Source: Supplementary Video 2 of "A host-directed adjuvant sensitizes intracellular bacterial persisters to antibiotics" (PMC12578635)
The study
The authors study how Staphylococcus aureus inside host macrophages responds to antibiotics, and screen for compounds that change the metabolic activity of these bacteria. They also built S. aureus reporter strains whose fluorescent protein is switched on by adding anhydrotetracycline (aTc).

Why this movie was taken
It is part of testing the inducible reporter strains, without the screened compounds. RAW 264.7 mouse macrophages were infected with S. aureus HG003 carrying aTc-inducible mKate (red), with gentamicin in the medium against extracellular bacteria and 2 µM aTc for induction. Hoechst 33342 (blue) marks nuclei; LysoTracker Green DND-26 (green) marks acidic compartments, used here for lysosomes. Red and green overlap appears yellow to orange. The grey background looks like transmitted light (not stated). Single panel, live confocal imaging, 60x oil objective, 37 °C; 13 frames, printed clock 0 to 23 s, so about 2 s apart. No scale bar is visible. Whether these cells also received rifampicin is not stated.

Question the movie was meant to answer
Where is the mKate signal relative to the macrophages, their nuclei and the LysoTracker-stained compartments, and does this change during the recording?

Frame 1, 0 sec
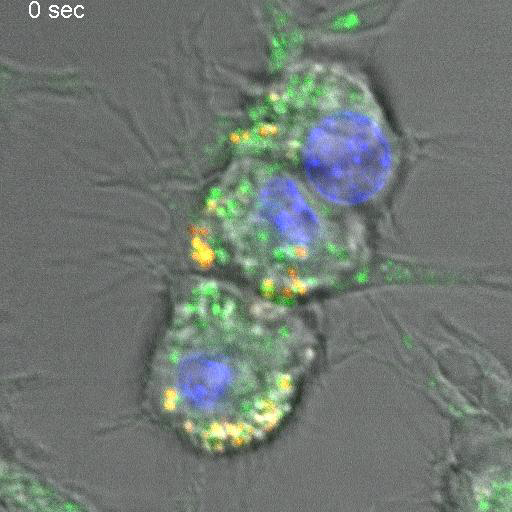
Macrophages engulf *S. aureus* into phagosomes, which normally fuse with lysosomes and are acidified by proton pumps. In other work, many of these bacteria survive there, some in a low-activity, antibiotic-tolerant state. Here aTc must cross the macrophage, vacuole and bacterial envelopes to switch on mKate, so a fluorescent bacterium has been able to transcribe and translate since aTc was added. Because mKate is stable, it need not be active at this moment. LysoTracker, a weak base, is trapped where pH is low. The recording tests whether mKate-positive bacteria sit in such compartments and stay there over 23 seconds, a window suited to vesicle movement rather than bacterial growth.

Three adjoining macrophages already carry induced bacteria, with mKate in puncta and clumps in the cytoplasm and none evident inside the Hoechst-stained nuclei. Most mKate overlaps LysoTracker, notably along the lowest cell's margin and in the large clump at the middle cell's edge, consistent with bacteria in acidic phagolysosomes. A few puncta in the middle cell show mKate with little LysoTracker, perhaps in less acidic vacuoles. Many lysosomes lack mKate. The nuclei look intact and the cells keep long, thin processes, so the hosts show no obvious sign of dying. One optical plane cannot separate bacteria inside a lysosome from those touching one.

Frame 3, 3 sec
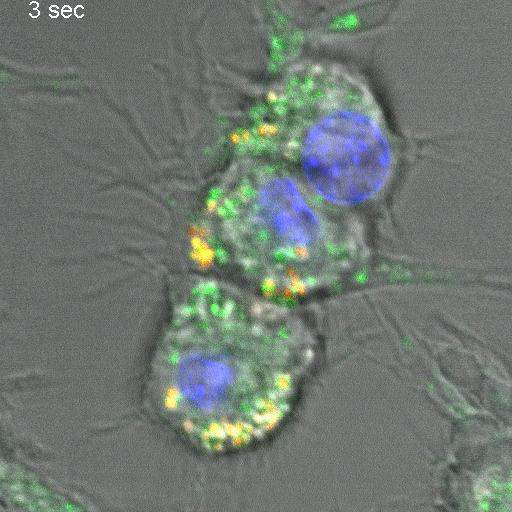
The bacteria-containing compartments stay put over these three seconds. The mKate clump at the middle macrophage's edge, the row along the lowest cell's margin and the puncta in the upper cell keep their places and their LysoTracker overlap, with no mKate appearing in the nuclei. Such stillness would fit large, cargo-filled phagolysosomes that are crowded or tethered in the cytoplasm, but three seconds is too short to exclude slow or intermittent transport.

The mKate-dominant puncta in the middle cell also remain poor in LysoTracker, so that difference is not single-frame noise. Strong mKate hiding weak LysoTracker is unlikely, because a neighbouring punctum with similar mKate carries about twice as much LysoTracker. Less acidic vacuoles are therefore the likelier explanation, though a very thin acidic space around a bacterium could look the same. Beside this cell's nucleus, an mKate spot still abuts a LysoTracker-rich body without visibly merging, perhaps a neighbouring lysosome. Some smaller lysosomes without mKate vary slightly in shape and brightness, which could be local jostling or small focus changes; none makes a clear directed run.

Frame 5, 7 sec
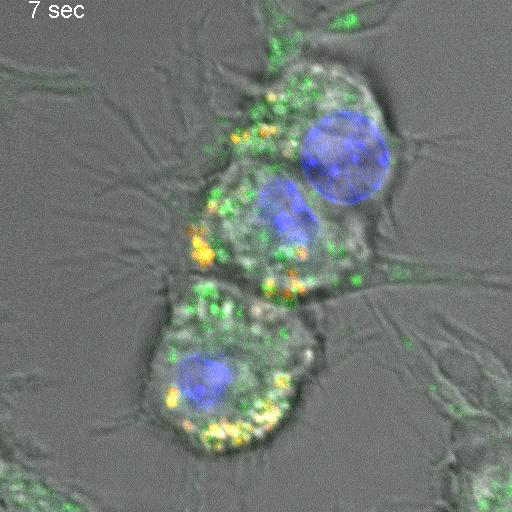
Lysosomes without visible bacteria are the more mobile compartments here, while the bacteria-filled ones stay parked. At the base of the long process leaving the middle macrophage, one LysoTracker-positive body without mKate shifts a short way toward the cell body, mostly in the first two seconds, while nearby mKate puncta hardly move. If the process belongs to this cell, the direction would fit dynein pulling the lysosome along microtubules toward the cell centre, which is well known for lysosomes elsewhere. One small step could equally be tethered jiggling or cytoplasmic drift.

The edge clump, the row along the lowest cell's margin and the upper cell's puncta keep their positions and LysoTracker overlap. The mKate spot beside the middle cell's nucleus still abuts its LysoTracker-rich neighbour without merging, and no mKate enters a nucleus. Seven seconds of stability makes chance overlap with passing lysosomes less likely and favours bacteria inside, or stably attached to, acidic compartments.

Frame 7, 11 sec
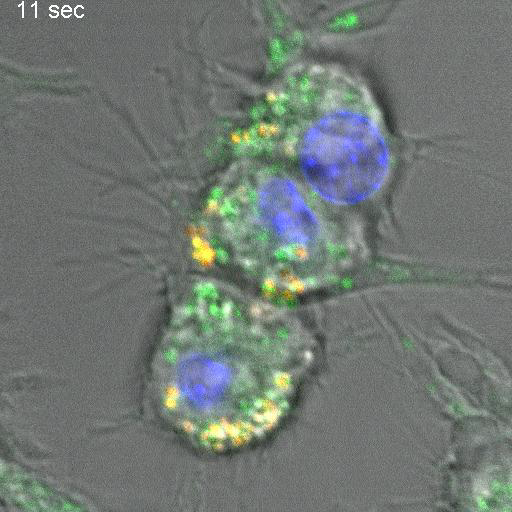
The LysoTracker-positive body at the base of the middle macrophage's process keeps moving toward the cell body, in both two-second steps and slightly farther in the second. It covers about a tenth of the upper nucleus's width, perhaps 1 µm if that nucleus is near 10 µm, or roughly a quarter of a micrometre per second. Continued steps in the same direction weaken the tethered-jiggling explanation, and such directed motion would fit dynein transport, although the motor and microtubules are unseen.

Not every bacterial compartment is parked: in the lower cluster of the middle cell, one mKate-dominant punctum shifts sideways between 9 and 11 seconds while its neighbours hold. It also looks dimmer, so it may have moved partly out of the focal plane. A small LysoTracker-poor vacuole could be freer than the packed, acidic ones, but one step cannot show that.

Elsewhere, mKate and LysoTracker keep their overlap, and the nuclei remain free of mKate.

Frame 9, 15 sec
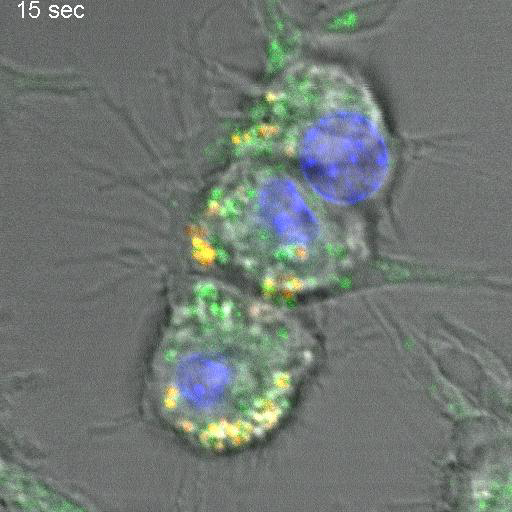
The LysoTracker-positive body at the base of the middle macrophage's process keeps travelling toward the cell body until 13 seconds, with little loss of pace, then turns back. By 13 seconds it has come in by about a fifth of the upper nucleus's width since the start; by 15 seconds it has slipped outward by about 3% of that width. A sustained inward approach and then a reversal would fit dynein followed by kinesin, or a motor letting go under tension; the motors themselves are unseen.

In the same cell's lower cluster, the punctum that moved sideways earlier drops toward its neighbours by 13 seconds and by 15 seconds is no longer a separate spot. Only a dim mKate arc remains between the left and right bacteria, with LysoTracker about as strong as mKate. This bacterial compartment is locally mobile, but loss of focus or packing against neighbours could explain the change; acidification or fusion is not shown.

In the upper cell, a diffuse mKate patch beside the nucleus becomes a compact, brighter spot. New mKate synthesis is improbable in four seconds, so a bacterial compartment has probably moved into focus. The two nearby touching mKate puncta stay distinct.

The large edge clump and the lowest cell's marginal row keep their places and LysoTracker overlap, consistent with stable residence in acidic compartments.

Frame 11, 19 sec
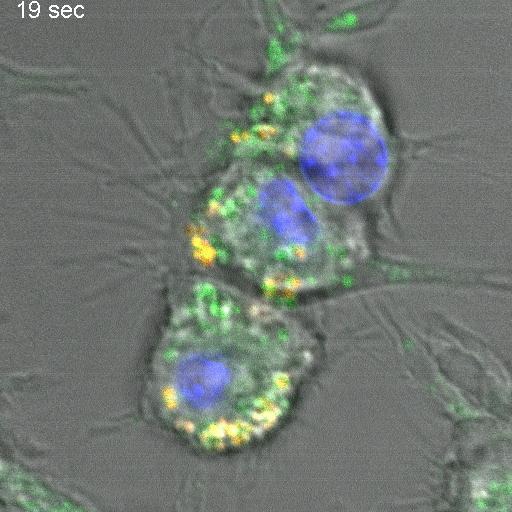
The LysoTracker-positive body at the base of the middle macrophage's process continues outward, toward the process, by about 3% of the upper nucleus's width. The outward phase has now lasted three consecutive steps, so it looks less like jiggling and more like a slow return; alternating dynein and kinesin pulls, or elastic recoil of a tether, would fit.

Some loaded compartments rearrange on the spot. At the lowest cell's margin, a pair of mKate-positive, LysoTracker-positive bodies tilts by roughly 20 degrees while staying joined, as if one phagosome holding two bacteria, or two touching ones, turned in place. In the middle cell's lower cluster, the formerly elongated mKate body on the side nearer the process has become compact, while the dim arc left by the mobile punctum persists with LysoTracker at least as strong as its mKate.

In the upper cell, the two touching mKate puncta remain distinct, and the spot beside the nucleus keeps its compact form. The mKate spot by the middle nucleus stays beside its LysoTracker-rich neighbour without merging.

LysoTracker has faded across all three cells by about a quarter since the start, and mKate much less. Such a shared loss fits bleaching, to which this dye is prone (PMC7254985), so the gradual dimming of lysosomes, including the pair beside the middle nucleus, is not evidence that they lost acidity. The edge clump and marginal row still overlap LysoTracker.

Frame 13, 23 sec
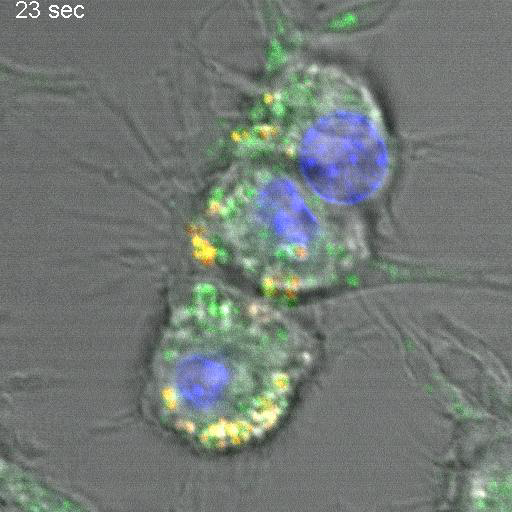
The LysoTracker-positive body at the base of the middle macrophage's process moves outward again, in both two-second steps, and has now undone about half of its earlier approach to the cell body. One long inward phase followed by one long outward phase supports back-and-forth travel, perhaps kinesin and dynein taking turns, though a loose tether would also fit. The lysosome pair beside this cell's nucleus stays at its faded level, in line with the general LysoTracker loss.

In the middle cell's lower cluster, the dim mKate arc weakens slightly and a gap shows between the LysoTracker-rich bacteria and the more mKate-dominant ones nearer the process. The mobile punctum is not distinct there; it has probably moved against a neighbour or out of focus, rather than lost mKate. On the lowest cell's side of its contact with the middle cell, a faint mKate spot is now about twice as bright as at the start. Twenty-three seconds is too short for much new mKate, so bacteria lying above or below the plane have probably come nearer to focus.

The edge clump, marginal row and perinuclear spot stay nearly in place, and the nuclei remain free of mKate. Over 23 seconds, most induced bacteria thus remain associated with acidic compartments, a minority stay LysoTracker-poor, and no clear switch between these states is seen. Their current metabolic activity remains untested here.

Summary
Macrophages hold engulfed *S. aureus* in membrane vacuoles that normally acidify by fusing with lysosomes; in other work with RAW 264.7 cells, *S. aureus* sits in intact, LysoTracker-positive vacuoles (PMC6050959). mKate reports bacteria that received aTc and made protein at some point, while LysoTracker reports low pH. At 0 s, three adjoining macrophages already carried mKate-positive bacteria, most overlapping LysoTracker. The middle cell's edge clump and the lowest cell's marginal row kept their places and overlap to 23 s, consistent with stable, cargo-filled phagolysosomes. Some loaded compartments shifted locally: one LysoTracker-poor punctum in the middle cell moved between 9 and 13 s and was no longer distinct by 15 s, a neighbouring elongated body became compact, and a pair at the lowest cell's margin tilted in place.

A lysosome without visible mKate, at the base of the middle cell's process, moved inward until 13 s by about a fifth of the upper nucleus's width, then reversed and recovered about half of that by 23 s. Faint mKate spots beside the upper nucleus and at the lowest cell's contact sharpened, probably by coming into focus. LysoTracker faded across the cells by more than a quarter, which fits bleaching rather than loss of acidity. The hosts showed no obvious sign of dying.

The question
The mKate signal lies within or at the edges of the macrophages, in the cytoplasm, with none evident in nuclei. About 95% of the mKate area carries LysoTracker, against roughly 27% expected if the same pattern were placed at random in the cells. A minority, mainly in the middle cell, is LysoTracker-poor. This pattern is present at 0 s and persists to 23 s, with only local movements and no clear transfer between compartments.

The movie answers clearly for the distribution in this plane over 23 seconds, but only partly for true location. One plane cannot separate bacteria inside an acidic compartment from those touching one, and LysoTracker does not identify lysosomes specifically. No uninduced or uninfected control is shown for leaky expression or background. Three cells cannot establish frequencies, nor can stable mKate show current metabolic activity.

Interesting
1. In this plane the lowest macrophage's bright bacteria line the margin away from its neighbour, but that is not the whole cell. A faint mKate spot at the contact sharpens here, and the three-dimensional view in Supplementary Video 3, apparently of the same cells, shows mKate clumps near the contact too. Loaded compartments probably surround the nucleus at different heights. Repeated z-stacks with a membrane marker would show whether any side is favoured.

2. Part of the middle cell's edge clump stays LysoTracker-poor beside a LysoTracker-rich part. Strong mKate masking weak LysoTracker is unlikely, because the LysoTracker-poor part has the weaker mKate. Neighbouring bacteria may occupy vacuoles of different pH, or some may lie at the cell surface. Ratiometric pH imaging with LAMP1, a membrane marker and antibody against extracellular bacteria would distinguish these.

3. Compartments without visible mKate moved farther than loaded ones over 23 s, with median shifts of about 5% against 2.5% of the upper nucleus's width, so bacterial cargo may limit transport. Confidence is moderate to low: few compartments could be followed, and motion in depth is unseen. Size alone need not explain it, since in other macrophages large bead phagosomes travel persistently to the nucleus while small ones move back and forth (PMC5719076). Tracking many vesicles, with bead-filled phagosomes as controls and microtubule or motor inhibition, would test it.

